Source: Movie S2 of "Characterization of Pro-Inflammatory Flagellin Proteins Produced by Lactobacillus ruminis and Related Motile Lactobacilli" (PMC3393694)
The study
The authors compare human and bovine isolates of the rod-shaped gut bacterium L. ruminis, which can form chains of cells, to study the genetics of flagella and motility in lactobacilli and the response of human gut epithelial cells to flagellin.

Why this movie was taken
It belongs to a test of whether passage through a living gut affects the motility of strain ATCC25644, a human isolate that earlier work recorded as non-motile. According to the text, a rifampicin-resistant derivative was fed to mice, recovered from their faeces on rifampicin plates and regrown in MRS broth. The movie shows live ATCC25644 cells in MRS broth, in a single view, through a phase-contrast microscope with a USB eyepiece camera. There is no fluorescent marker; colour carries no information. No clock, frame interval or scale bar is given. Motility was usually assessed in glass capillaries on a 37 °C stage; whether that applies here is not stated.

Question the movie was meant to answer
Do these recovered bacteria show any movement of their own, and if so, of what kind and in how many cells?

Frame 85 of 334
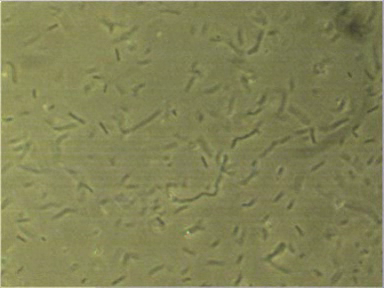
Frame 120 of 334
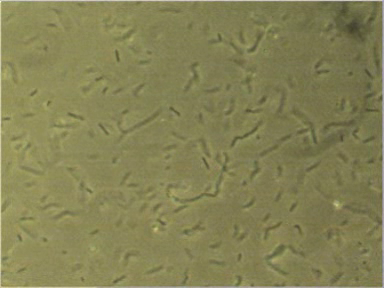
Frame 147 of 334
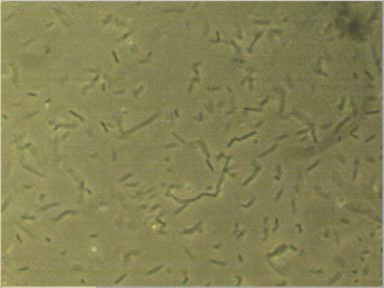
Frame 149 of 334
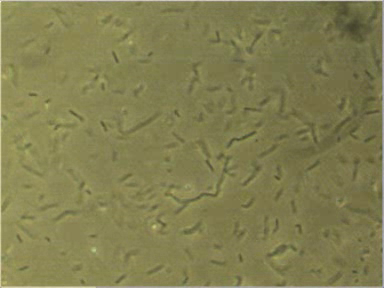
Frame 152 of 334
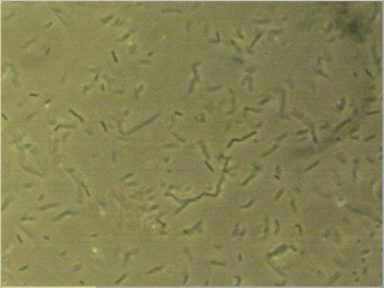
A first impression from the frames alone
One jointed pair folds and straightens on a beat of about 14 frames without travelling. Seen: the pair repeatedly opens to a hook and straightens, keeping roughly one period from when it becomes clear to the end, while immediate neighbours do not share the beat. Established: Brownian bending has no preferred period. Inference: a flagellar motor in one cell probably swings it about a flexible, incompletely cut septum, or a flagellum tethers one cell so that it rotates. The strain was recorded as non-motile, so this is the best candidate for movement of its own. The true motion could be a full rotation seen in projection, and it could be faster than it looks if the camera undersamples it.

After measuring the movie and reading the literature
One bent bacterial pair turns rhythmically in place
In a film of a gut bacterium usually recorded as non-motile, one bent two-cell pair goes through about 20 rhythmic turns without travelling, which probably means that it has a working rotary motor, although flagella were not seen and no killed cells were filmed for comparison.

What cannot be tested comes first: there are no killed cells, no inhibitor, no flagellin stain of this pair, no unpassaged movie of the strain and no frame rate. The flagellar cause is inference, and the count is one pair in one movie.

Lactobacillus ruminis ATCC25644, a human isolate usually found bare of flagella, was fed to mice and recovered. The authors say that some recovered cells tumble but do not run. Does one jointed pair really beat?

It does. After removing duplicate frames, the pair at x=82, y=188 returns to the same view about every 14 frames, with five recurring autocorrelation peaks and a harmonic near 7. Aligned to the pair, the lower cell swings at 13.97 frames with 92 times the median power, over about 20 cycles. The elbow stays within about 4 pixels.

Is it alone? Two measures say so: the local spectral survey (12.6, next best 5.1 of 131 windows; present in 3 of 3 thirds), and sideways swing when the body is followed (81, against at most 44 in 118 other rods). Two do not: rod angle in that same control (29.8, others up to 54) and a fixed-window centroid. Uniqueness is likely but not settled.

The wording 'folds and straightens' probably needs correcting. Phase averages show a hook, a faint straight view, a hook to the other side, then a dark straight view, as if the arm passes at two heights. In a cross-validated test 18 of 20 cycles agree. Against a clean rotation: left and right darkness are not in opposite phase, the phase order holds in only 16 of 20 cycles and differs before frame 100, and a blind two-segment fit failed to recover the obvious straight views. I put turning about the long axis at 0.7 and planar or conical flexing at 0.25.

In Movie S1, of the flagellate bovine strain, 4 of 28 travelling tracks show matched rhythms in angle and curvature, so flagellate chains of this species can look like this while swimming.

The paper reports tumbling in general, not this pair, and the figures opened (1, 2, S6) show no passaged cells. In-place rotation of tethered bacteria is a standard assay, and a fully motile mutant of this strain is published. What remains new is modest: one pair with a sustained rhythm in a movie labelled tumbling.

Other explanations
1. Planar flexing, or a conical swing of one cell about a soft septum (first reader's first option), 0.25. For: the kink is at a cell junction; points (a)-(c). Against: two unlike straight views, 18 of 20 cycles.
2. Brownian bending, 0.04. For: most cells only jiggle; some other rods give angle peaks as high or higher in one control. Against: five recurrent autocorrelation peaks with a harmonic and a sideways swing nearly twice the best of 118 rods.
3. Camera or codec artefact, below 0.02. Against: large jumps recur at about 50-frame steps, not 14; the signal is local.
4. Stage vibration or flow, 0.02. Against: neighbours do not share the beat in checks. The similar angle periods of a few rods in a check keep this from zero.
5. Driven by a hidden motile neighbour, 0.05. For: blurred bodies lie alongside. Against: none shows the period.
6. Aliasing of a faster rotation, 0.05 (rate only). Against: the arm stays sharp and views change smoothly.
7. Contaminating motile species, 0.03. Against: the paper reports PCR, 16S and API confirmation, data not shown.

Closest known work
Nearest: PMC3393694 (opened; source): the same cells reported as tumbling without runs. What is left as new is one pair's sustained rhythm, about 20 turns in place.
PMC12688256 (opened by passages): spontaneous ATCC25644 mutant with flagella and full motility, linked to a ~35 kb deletion and loss of FpsR; same strain, but an in vitro mutant and fully motile.
PMC4393605 (opened by passages): human isolates including ATCC25644 aflagellate and non-motile by flagellum staining.
PMC6079164 (opened by passages): tethered-cell assay, continuous rotation of E. coli bodies counted by video; same principle of in-place rotation, different species, deliberately tethered.
PMC6126814 (opened by passages): Salmonella body rotation and wobble from power spectra of flickering images; free swimmers.
PMC6855561 (search opening only): surface-attached rotation in Pseudomonas. No report of steady in-place rotation in ATCC25644 was found in the searches made.

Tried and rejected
Other candidate objects (x=20 y=225-240; x=60 y=215; x=64 y=133) only drift or jiggle. A broad-band spectral score was dominated by slow reorientation (periods 27-40) and replaced. Fixed-window centroids did not isolate the pair, nor did rod angle in the body-following control. The upper-arm centroid mixes with elbow displacement, so the lower cell was used as phase reference. The blind two-segment fit was unreliable. The claim in my first draft that at least one motor ran without obvious reversals is withdrawn (16 of 20). Short-period sites at x=10 y=80 and x=321 y=123 showed no cycle by eye. Handedness was not assigned because the focus direction is unknown.

